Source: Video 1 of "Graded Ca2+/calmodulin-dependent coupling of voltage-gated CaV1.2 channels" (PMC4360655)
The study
The authors use electrical recording, calcium imaging, super-resolution microscopy and protein-interaction assays in mouse ventricular myocytes and tsA-201 cells to ask how CaV1.2 voltage-gated calcium channels gate relative to one another.

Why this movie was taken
It records calcium signals just beneath the surface membrane of a freshly isolated adult mouse ventricular myocyte (wild type). The cell is patch-clamped in whole-cell mode, held at −80 mV, and dialysed through the pipette with the calcium indicator Rhod-2, which brightens when calcium rises. The bath contains 20 mM calcium to favour calcium entry; the slow calcium buffer EGTA is used to limit signal spread. Imaging is by TIRF, so only the part of the cell close to the coverslip is visible. Single panel; the colour bar gives change in calcium from 0 (dark red) to 100 nM (white). Acquired at 100 Hz (10 ms per image); no clock is printed, the playback rate is not stated, and the file appears to contain repeated frames. Scale bar 5 µm.

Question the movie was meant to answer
How does calcium beneath the membrane of a resting heart muscle cell vary in place, time and size?

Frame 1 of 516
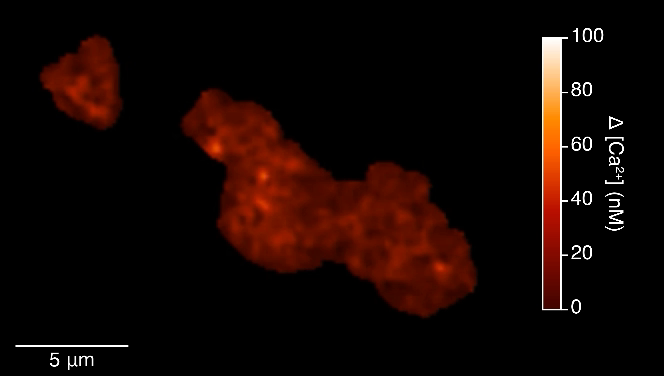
The ventricular myocyte is at rest, with calcium beneath its membrane low almost everywhere but already raised at a few points. Its surface membrane carries CaV1.2 channels, which in a beating heart open on depolarization and admit the calcium that triggers ryanodine receptors in the sarcoplasmic reticulum to release more, driving contraction. Here the cell is clamped at −80 mV, where CaV1.2 rarely opens, but the steep voltage and 20 mM outside calcium push ions strongly inward through any channel that does. EGTA captures calcium as it diffuses away, so Rhod-2 should report entry close to its source. The lit areas are where membrane lies close to the coverslip, probably two footprints of one cell.

Most of this membrane sits within about 15 nM of baseline, a mottle that may be largely noise. Three compact spots, under about 1 µm across, reach some 40–50 nM: one at the margin of the large footprint, one a few micrometres further in, and one near its opposite end. They could be openings of single channels or small clusters; local store release is an alternative this image cannot exclude. Later frames will show whether these sites flicker, recur or vary in size, as expected if channels gate alone or together.

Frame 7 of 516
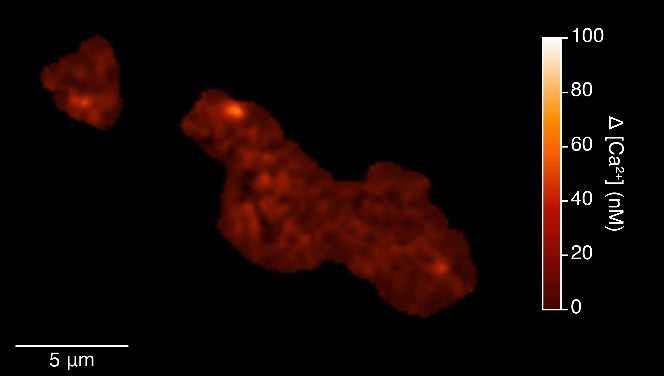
The myocyte is admitting calcium in brief, local bursts, each patch of membrane switching on and off apart from the rest. At the margin of the narrow end of the large footprint, a previously quiet site jumps from the mottle to about 60 nM between one image and the next and stays on in the following image, while membrane 1–2 µm away stays near baseline. So abrupt and confined a rise suggests channels opening, with EGTA mopping up calcium as it spreads. Its somewhat greater height than the earlier 40–50 nM spots could mean more CaV1.2 channels open together, or longer openings within an exposure.

A site in the small footprint rises one image before this one and holds at about 45–50 nM. The spot at the far end of the large footprint fades into the mottle, then returns in the same place, supporting a fixed channel site that reopens. The other two initial spots have weakened or faded. No wave links the sites, though a small, local store release remains possible.

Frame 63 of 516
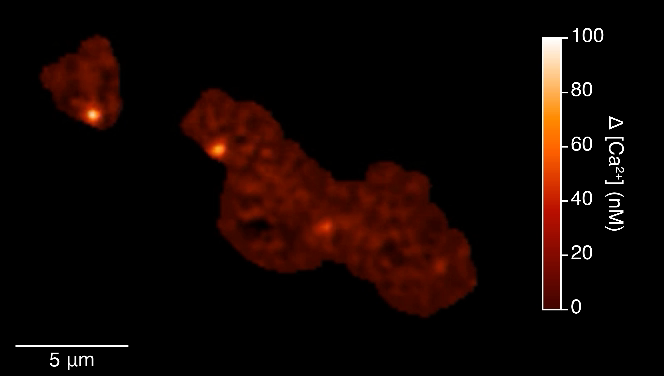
The myocyte keeps admitting calcium at scattered membrane sites, and these now differ clearly in how often they fire and how large their signals are. The site at the far end of the large footprint is the busiest: it rises repeatedly to about 55–75 nM, sinks towards the mottle and returns in the same place. This strengthens the case for a fixed group of channels with unusually high opening probability. The frame 7 hotspot fades over a few images and reappears only once, at about 50 nM around frame 43, so it too is a fixed site, but a rarely active one.

In the current image, the small footprint reaches about 85–90 nM less than 1 µm from its earlier site, the narrow end's margin has climbed over three images to about 75 nM, and a site at the footprint's waist reaches about 50 nM. These sites lie some 6 µm apart with quiet membrane between them, so they probably coincide by chance. The range of sizes fits varying numbers of CaV1.2 channels opening together, but open time within an exposure and distance from the coverslip could also contribute.

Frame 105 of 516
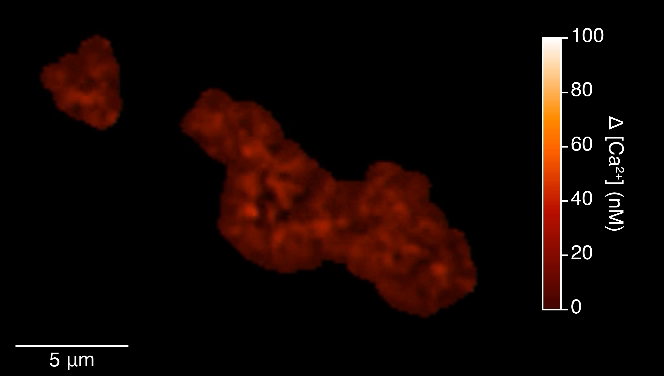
The myocyte's small footprint gives its first large calcium entry, then fires repeatedly while most other membrane is quiet. Its site rises from the mottle to about 60 nM and in the next image exceeds the 100 nM scale over about 0.7 µm, stays clipped for three images, fades through about 50 nM and twice returns to 100 nM or more. It has decayed towards the mottle, then fires once more at about 85 nM. So many returns within about 20 images fit a group of CaV1.2 channels that keeps reopening; after a spark, a cardiac release site normally passes through a refractory period (PMC5796647). The steep first rise alone could be either.

A neighbour under 1 µm away lights with the first surge, where spillover could contribute, but later reaches about 60 nM on its own while the first is weaker, suggesting two adjacent channel clusters.

The narrow-end margin holds at about 50–70 nM, goes silent for over 20 images and returns at about 60 nM. The waist site fires briefly three times, at about 65–90 nM, while the far-end site manages only about 45–50 nM, so "busiest" described the earlier period, not a fixed ranking. No strong site is active now.

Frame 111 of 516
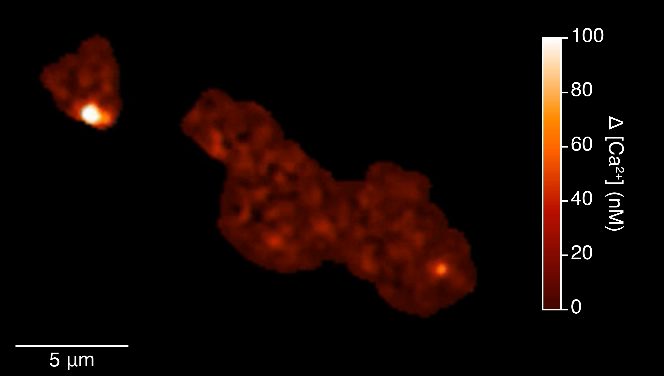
The small footprint surges again, in two steps and apparently with its neighbour. One site there rises from the mottle to about 75 nM, and in the next image it exceeds the 100 nM scale, so its true peak is unknown. An asymmetric shoulder of about 65 nM covers the neighbouring site, suggesting that both clusters are active, though spillover could contribute. The two-step growth is what CaV1.2 channels recruiting one another would produce, but an opening that began late in the first exposure would look similar.

The narrow-end margin had fired earlier, reaching about 90 nM in one image, falling to about 45 nM in the next and then sinking into the mottle. So quick a loss shows that calcium from one burst clears within a few images. The far-end site flickers at about 50–60 nM, closing once in between, with no comparable surge. Size therefore varies between sites as well as within them, and no wave crosses the membrane.

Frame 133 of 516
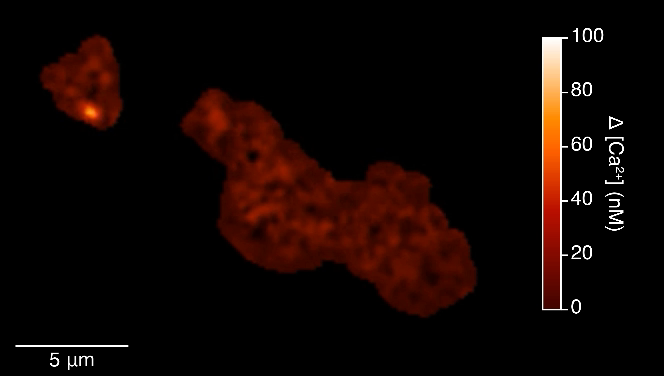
The myocyte's small-footprint site stays active throughout this interval, letting calcium in almost continuously instead of in isolated blips. Its signal stays at or above 100 nM for nine images, dips to about 70 nM, surges past the scale again, dips once more, recovers for several images and has now dropped to about 75 nM. This repeated waxing without silence, over more than 20 images, suggests a CaV1.2 cluster in which varying numbers of channels are open, or a channel with unusually long openings. It is less like one store release, since cardiac sparks usually rise once, decay and leave their site refractory for a time (PMC5796647).

The narrow-end margin behaves differently, rising from about 35 nM to nearly 100, dipping and peaking again, shutting, returning at about 80–90 nM and shutting again. A weaker site near the footprint's waist persists at about 40–60 nM before fading. The far-end site fires once at about 75 nM, flickers weakly, then falls silent. Their mismatched timing argues for local gating, not a shared voltage change or wave, so the present lull is probably chance.

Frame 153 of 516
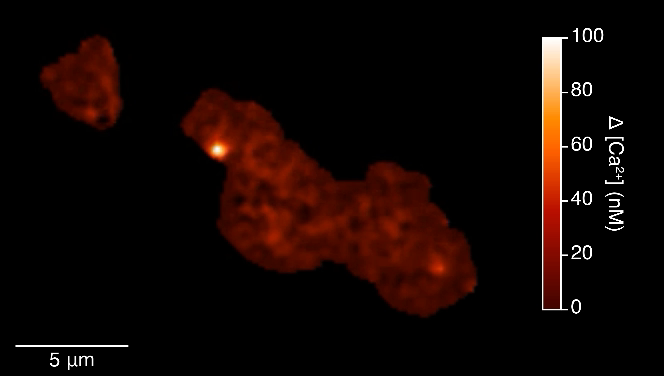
The myocyte's calcium entry shifts from site to site as separate channel clusters open and close on their own schedules. The small-footprint site finally falls silent for about ten images, then refires at about 60–75 nM and flickers up to nearly 100 nM, dropping to about 50 and 75 nM in between. It then winds down through about 90 and 65 nM into the mottle. The fluctuating climb and the stepped decline fit a changing number of open CaV1.2 channels better than one all-or-none event, though varying open time within each exposure could also produce them.

The narrow-end margin fires alone while the small footprint is silent, jumping from about 45 nM past the scale in one image and closing within three. It flashes again at about 90 nM, shuts, and now climbs over four images to about 95 nM as the small footprint closes, so a shared voltage change is unlikely to drive both. The waist site reaches about 60 nM before fading, and the far-end site stays near the mottle until a late burst of about 60 nM. The renewed activity supports reading the earlier lull as chance.

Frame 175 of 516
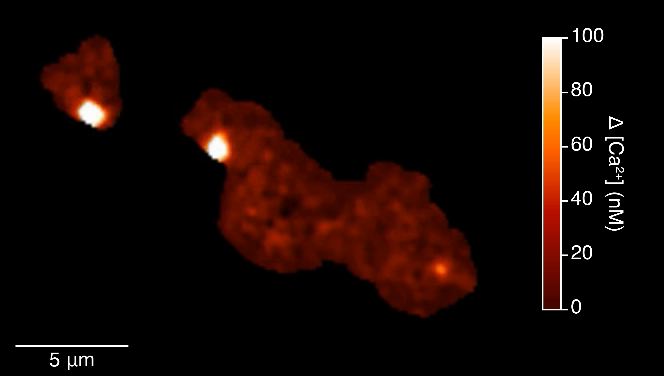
The myocyte's two strongest entry sites now pass far more calcium, and for longer. The narrow-end margin first gives an isolated burst to about 95 nM and falls silent, then climbs over three images to the scale limit, dips twice to about 75 nM and stays at or above the limit for the last nine images, its saturated spot growing to about 0.7 µm. Such sustained, strengthening entry suggests that more CaV1.2 channels in the cluster are open together, or that their openings have lengthened. It fits a single cardiac spark poorly, though repeated store release could add to it.

The small footprint refires within two images to above 100 nM and stays near that level except for brief dips to about 50 and 65 nM. It ends in its broadest signal yet, with the neighbouring cluster lighting up at about 75 nM. It dips as the margin first surges, so their shared peak now is probably chance, although activity may be rising overall. The far-end site reaches about 95 nM in the middle of this interval, then settles near 60 nM. The waist fires twice and the mid-footprint weakly, all briefly. Quiet membrane between the sites still argues against a wave.

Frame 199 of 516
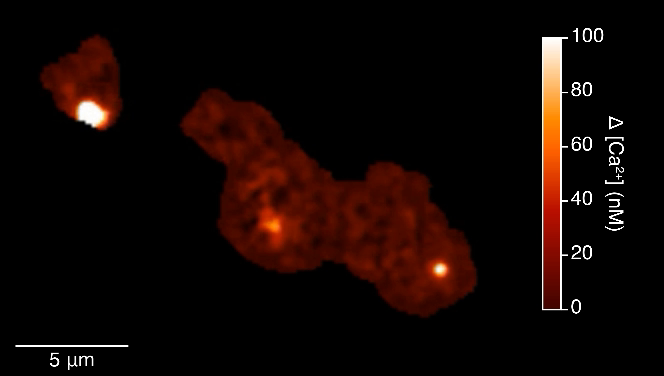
The myocyte's entry sites part company again: the narrow-end margin shuts down while the small footprint keeps admitting calcium and a mid-footprint site comes alive. The margin's saturated signal shrinks, drops through about 45 nM into the mottle within two images, rebuilds over several images to about 70 nM and is now silent. Its collapse beside a still-active neighbour supports reading their shared peak as chance, and fits most of the margin's CaV1.2 channels closing.

The small footprint exceeds 100 nM in every image, its saturated area now 1 µm or more across and covering the neighbouring cluster, so clipping hides its gating steps. This persistence resembles the persistent activity described for clusters of voltage-gated calcium channels in arterial muscle (PMC8607693), and poorly fits a single store release.

The far-end site stays on, mostly at about 50–80 nM, then jumps to nearly 100 nM in the latest image without widening much. More channels open together, or longer openings, could explain it. The mid-footprint site fires repeatedly, peaking at about 75 to nearly 100 nM, at one point stretched towards an adjacent spot, which suggests neighbouring channels or clusters.

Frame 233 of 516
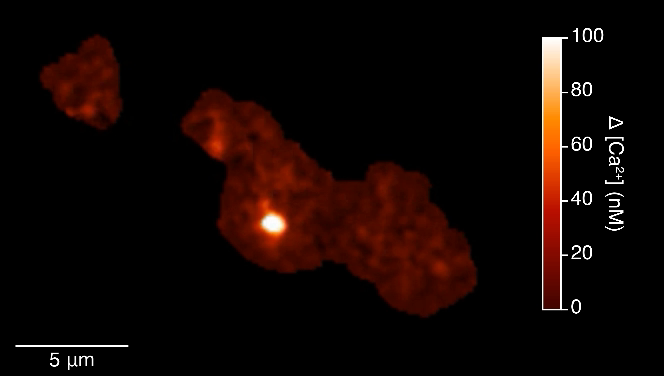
The myocyte's main calcium entry moves to a different cluster: the small footprint shuts in steps after long activity, and the mid-footprint site gives its strongest signal so far. The small footprint stays above 100 nM for nearly 50 images in all, with one brief dip. Its neighbour falls silent first; the main site then drops through about 95 and 60 nM, holds near 45 nM for three images and sinks into the mottle. That plateau looks like a last channel or small group still open after the others have closed. Calcium-dependent inactivation of CaV1.2 could have helped end the entry, but clipping hides any gradual decline beforehand.

The mid-footprint site swings between about 40 and 100 nM, decays to about 15 nM, smoulders near 50 nM and nearly stops. It then climbs from about 25 through 40 and 80 nM to above the scale in three images, and stays there. Such stepped growth suits progressive recruitment of CaV1.2 channels.

The narrow-end margin fires on and off at about 45–85 nM, so its channels have not stayed shut. The far-end site falls from above 90 nM almost to the mottle, recovers to about 75 nM and fades again. Quiet membrane between sites again argues against a wave.

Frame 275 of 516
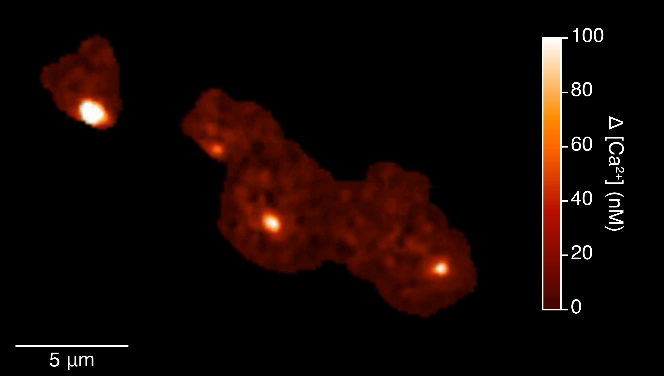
The myocyte now admits calcium at all four main sites at once, but each is still gating to its own pattern. The mid-footprint site never falls silent: it stays near or above 100 nM in almost every image, with brief dips to about 75–85 nM. An active period of more than 40 images fits a CaV1.2 cluster whose number of open channels varies, and poorly fits a single brief store release.

The small footprint stays quiet for most of this interval, flickers at about 45–55 nM, reaches the scale limit, dips once to about 50 nM, then stays high. Its saturated area widens over the last few images to about 0.7 µm as the neighbouring cluster brightens from about 35 to 80 nM. Its channels therefore remained able to open after the earlier shutdown; if calcium-dependent inactivation contributed, they have recovered. The staged growth suggests channels and then the adjacent cluster joining in, perhaps by recruitment, though spillover could contribute.

The narrow-end margin stays active between about 30 and 100 nM and now sits near 60 nM. The far-end site rebuilds from near silence to almost 100 nM, sags to about 60 and returns to about 95 nM, still narrow. The sites' timings do not match, so a shared voltage change remains unlikely.

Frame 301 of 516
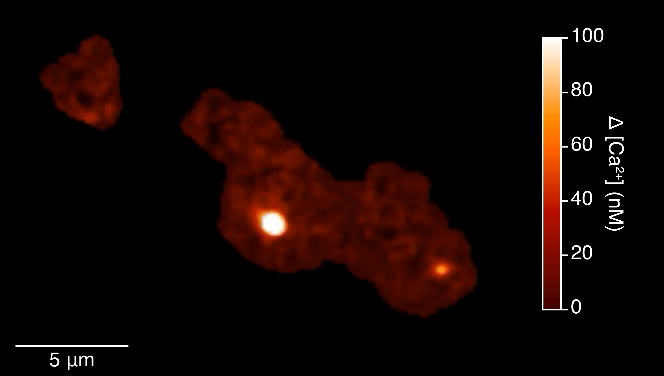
The myocyte's mid-footprint entry proves to come from at least two neighbouring channel groups. Its signal stays near or above 100 nM while a shoulder on one side brightens to about 70–80 nM. The main spot then briefly weakens to about 75 nM, leaving two resolved spots about 0.6–0.75 µm apart. Both surge and merge, then the second group fades back to a shoulder and is lost while the first persists above the scale and broadens. Their joint surge could mean that calcium from one group promotes opening in the other, or chance; the separate shutdown shows that they are not locked together. Direct contact between channels could coordinate gating within each group, but probably not across that gap.

The small footprint stays above 100 nM, falls through about 90 and 65 to 40 nM, reopens twice to about 70–75 nM and sinks into the mottle. This flickering shutdown suggests a few channels still opening after most have closed, perhaps limited by calcium-dependent inactivation. The narrow-end margin drops from about 75 nM to the mottle in one image and stays silent. The far-end site falls from about 100 to 25 nM and recovers to about 70–75 nM, again on its own schedule.

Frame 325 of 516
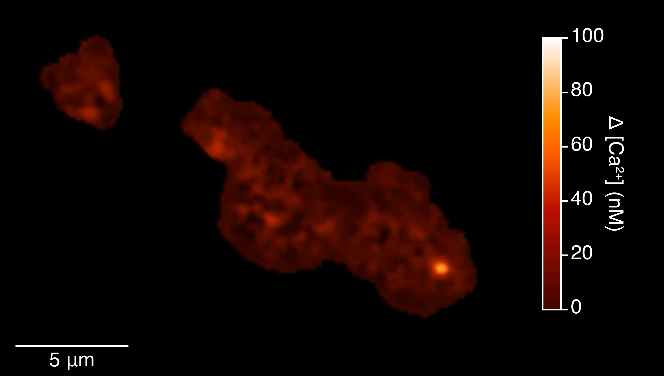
The myocyte's mid-footprint site shuts down in a stop-start fashion, leaving the far-end site as its main calcium entry. The mid-footprint signal drops from about 100 nM to about 50 nM between two images, rebounds to the scale limit over the next two and then falls to about 40 nM in one. These losses show that calcium clears within about one image here, so a slower change must reflect changing influx. The site then climbs again through about 45, 60 and 75 nM to 95 nM over five images, at the same spot but narrower, before fading to the mottle. Such a staircase fits CaV1.2 channels joining a few at a time, although lengthening openings would look similar. The second group does not visibly join.

The far-end site stays on in nearly every image, varying between about 45 and 90 nM without spreading. The small footprint flickers, once reaching about 85 nM, then falls silent. The narrow-end margin stays quiet until a two-image burst of about 75–85 nM just before the current image, where it has already weakened to about 40 nM. The sites again behave as independent clusters.

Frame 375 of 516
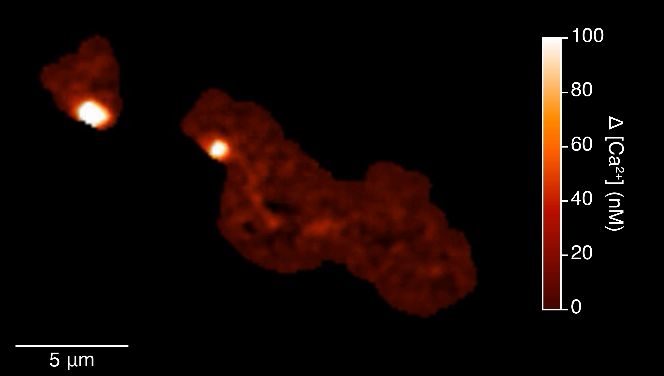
The myocyte's main calcium entry returns to the small footprint and the narrow-end margin, while the far-end site dwindles and shuts. The small footprint flickers for some 30 images between about 50 and 100 nM, briefly clipping, before falling silent. It then restarts from the mottle to above 90 nM in one image, stays near the scale limit and swells to a saturated area nearly 1 µm long, as its neighbouring cluster brightens steadily to about 90 nM. That growth probably includes the neighbour opening, though spillover from a large influx could add to it. So prompt a restart fits CaV1.2 channels that remain available to reopen, and poorly fits a store site that needs time to recover.

The margin fires early at about 75–80 nM, goes quiet, then rises to about 90 nM and holds before dipping and finally exceeding the scale. It is already strong while the small footprint is silent. The mid-footprint, largely quiet, flashes twice for one or two images at about 90–100 nM. The far-end site begins at about 100 nM, fluctuates lower and closes as the other two peak. A shared voltage change therefore remains unlikely, and their overlap is probably chance.

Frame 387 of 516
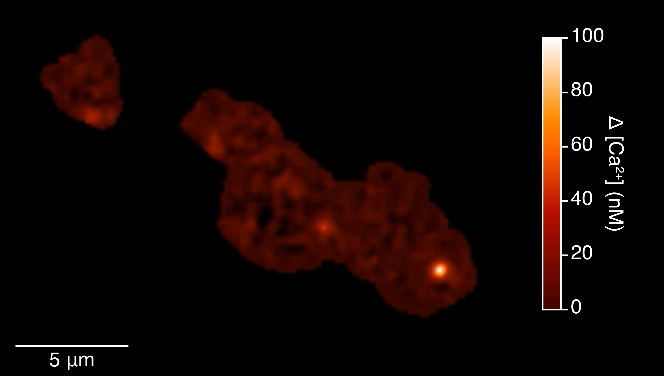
The myocyte's two large entry sites wind down by different routes while the far-end site takes over. The small footprint's saturated area shrinks over several images before dropping to about 50 nM, refiring narrowly near 75 nM and sinking almost into the mottle. Early on it loses its elongated shape, as expected if the neighbouring cluster closes first and the main CaV1.2 channels follow.

The narrow-end margin instead goes from about 100 nM to the mottle in one image, while the small footprint is still saturated. It is back at about 75 nM in the very next image, climbs past the scale again and fades over several images. So prompt a return poorly fits a refractory release site and suggests that many of its channels had closed without lasting inactivation.

The far-end site builds from silence through about 40 and 60 to 85 nM in four images, holds at about 65–85 nM and now reaches about 90 nM, still narrow. The mid-footprint flickers at about 55–75 nM and closes. The far-end site first brightens while the small footprint is strong, so the apparent handover is probably chance.

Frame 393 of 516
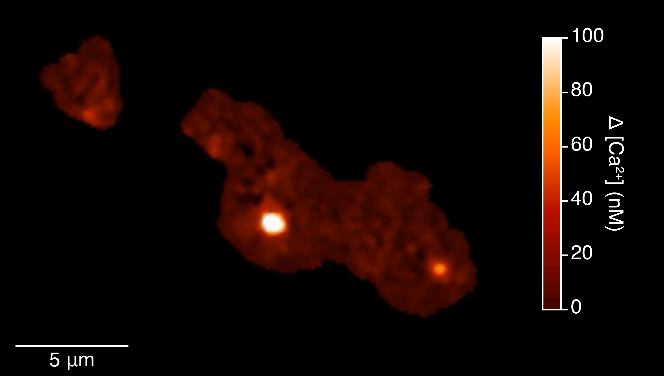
The myocyte's mid-footprint site, silent at first, reopens and becomes its dominant calcium entry within a few images. It rises from the mottle to about 50–55 nM, reaches 100 nM in the next image, and its saturated area then keeps growing, from about 0.2 to 0.6 µm across. The small first step followed by a surge is what CaV1.2 channels recruiting neighbours would produce, though one image could simply have caught a late opening. The later spread suggests more channels joining, perhaps including the adjacent group, but steady influx that builds up calcium locally and outpaces EGTA would also widen it. Growth over several images is slower than the roughly 10 ms rise typical of a cardiac spark.

The small footprint refires narrowly at about 65–80 nM over two images and closes, while the faint waist site fades. The far-end site falls from about 90 to 65 nM before levelling off, still open. It begins weakening before the surge, so the two are probably unconnected.

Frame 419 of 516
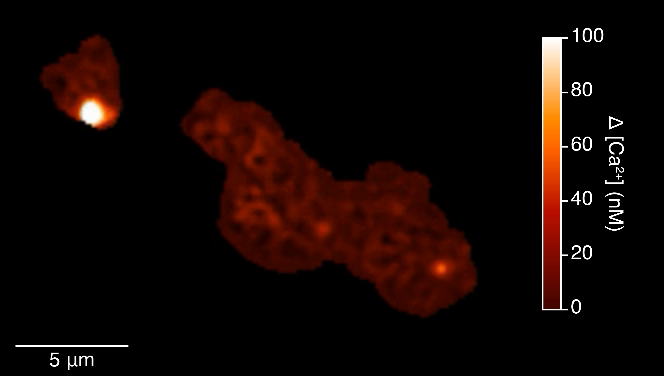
The myocyte's main calcium entry moves from the mid-footprint site to the small footprint, after each has gone through another cycle of strong and weak gating. The mid-footprint signal falls from above 100 nM to about 40 nM in two images, then fluctuates between about 60 and 95 nM without closing, builds back to the scale limit and goes silent. No steady level appears, as expected if the number of open CaV1.2 channels keeps changing.

The small footprint jumps from about 40 nM to above the scale in two images and stays there for eight. It steps down through about 90, 60 and 50 nM to the mottle, pauses for a few images and climbs back through about 40, 65 and 85 nM to saturation. The clipped area then broadens to about 0.7–0.8 µm, with a shoulder over the neighbouring cluster that suggests this cluster joins in, or that calcium spills over. The same site can therefore open abruptly or in stages. So rapid a restart again poorly fits a refractory release site.

The narrow-end margin reaches about 80 nM, then smoulders at 40–60 nM before closing. The far-end site fades to about 40 nM, rebounds to nearly 100 nM and settles near 55 nM, again out of step with the others.

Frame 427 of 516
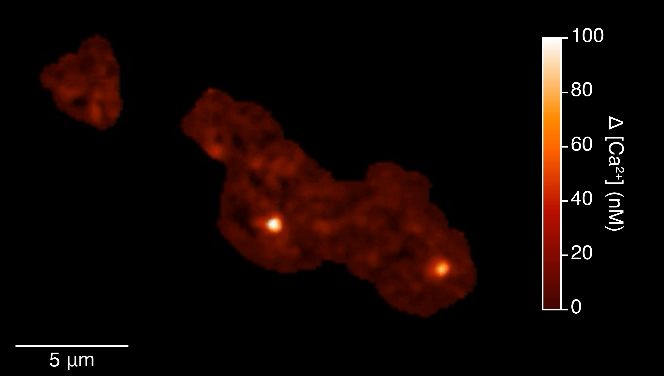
The myocyte's small-footprint cluster winds down in steps while the mid-footprint site takes over as the strongest entry. The small footprint first swells slightly above the scale, then narrows to about 95–100 nM and falls through about 70 and 45–50 nM into the mottle. Such graded loss fits CaV1.2 channels closing a few at a time, perhaps helped by calcium-dependent inactivation. Clearance of a large calcium load would also leave a tail, so the decline alone cannot separate these or exclude decaying store release.

The mid-footprint site starts with a false start of about 60 nM that fades to the mottle. It then returns over successive images at about 65, 70 and nearly 100 nM, at one compact spot. It is briefly elongated, but not towards the second group, which stays silent, so entry now comes from the first group alone. Recruitment within one group would look like this, as would a longer opening.

The far-end site rises to nearly 100 nM, drops to about 60 and recovers to about 80 without shutting. Brief, weak flickers at the narrow-end margin and waist match neither, so gating remains local.

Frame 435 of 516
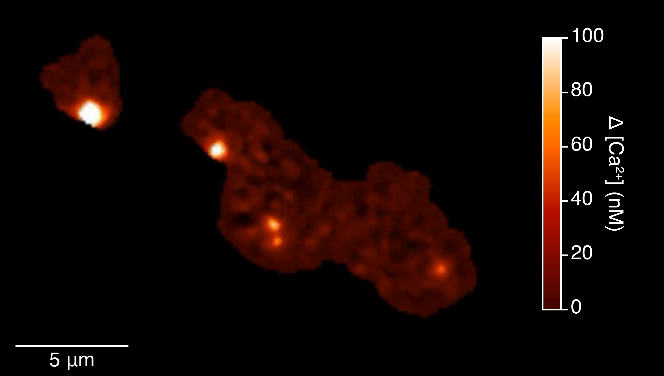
The myocyte's narrow-end margin and small footprint show two ways a site can reach high calcium entry: uneven build-up and sudden surge. The margin's weak flicker, about 45–55 nM, grows through about 70 to 80–85 nM, slips back to about 55 nM in one image and then reaches 95–100 nM, staying compact. This stop-start rise fits CaV1.2 channels joining and leaving, although changing open times would look similar, and it is slower than a typical cardiac spark's rise. The small footprint flickers near 50 nM, sinks to about 30 nM, then far exceeds the scale across about 0.7 µm in the very next image, and its neighbour brightens to about 60 nM. Many channels probably opened nearly together, though this jump alone cannot exclude store release.

The mid-footprint's lead was brief: it falls through about 75 nM to silence, then reopens as two spots of about 80 and 60 nM some 0.75 µm apart, supporting two separate channel groups there. The far-end site peaks near 100 nM and declines to about 55 nM. It is already weakening before the small footprint surges, so no shared signal need link them.

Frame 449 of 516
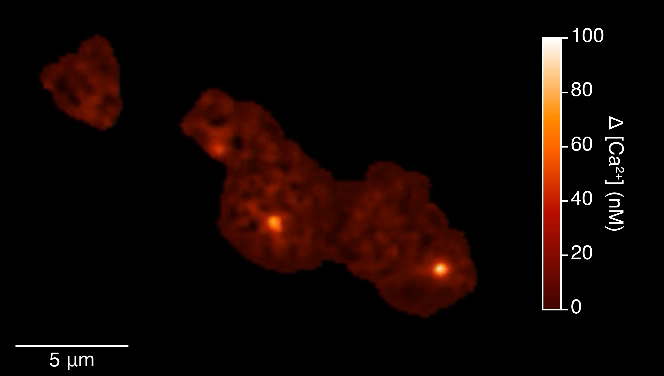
The myocyte's small footprint and narrow-end margin wind down together, leaving the mid-footprint and far-end sites to carry most of the calcium entry. The small footprint stays saturated while narrowing, then falls through about 50 nM into the mottle. The margin first reaches the top of the scale and holds, then declines through about 95 and 65–70 nM to a weak 45 nM. Because this margin has earlier gone from about 100 nM to the mottle in one image, clearance alone poorly explains its slower fall; CaV1.2 channels probably close a few at a time, perhaps helped by calcium-dependent inactivation.

The parallel decline is not cell-wide: the mid-footprint sinks to a faint 30 nM patch, exceeds 100 nM before and during the fall of the other two, dips once and is now near 75 nM. Only one of its two groups reopens strongly, again showing that they can gate separately. The far-end site dips to about 50 nM, rebounds to nearly 100, sags to about 60 and is now near 85 nM, staying narrow, as repeated opening and closing within one cluster would produce.

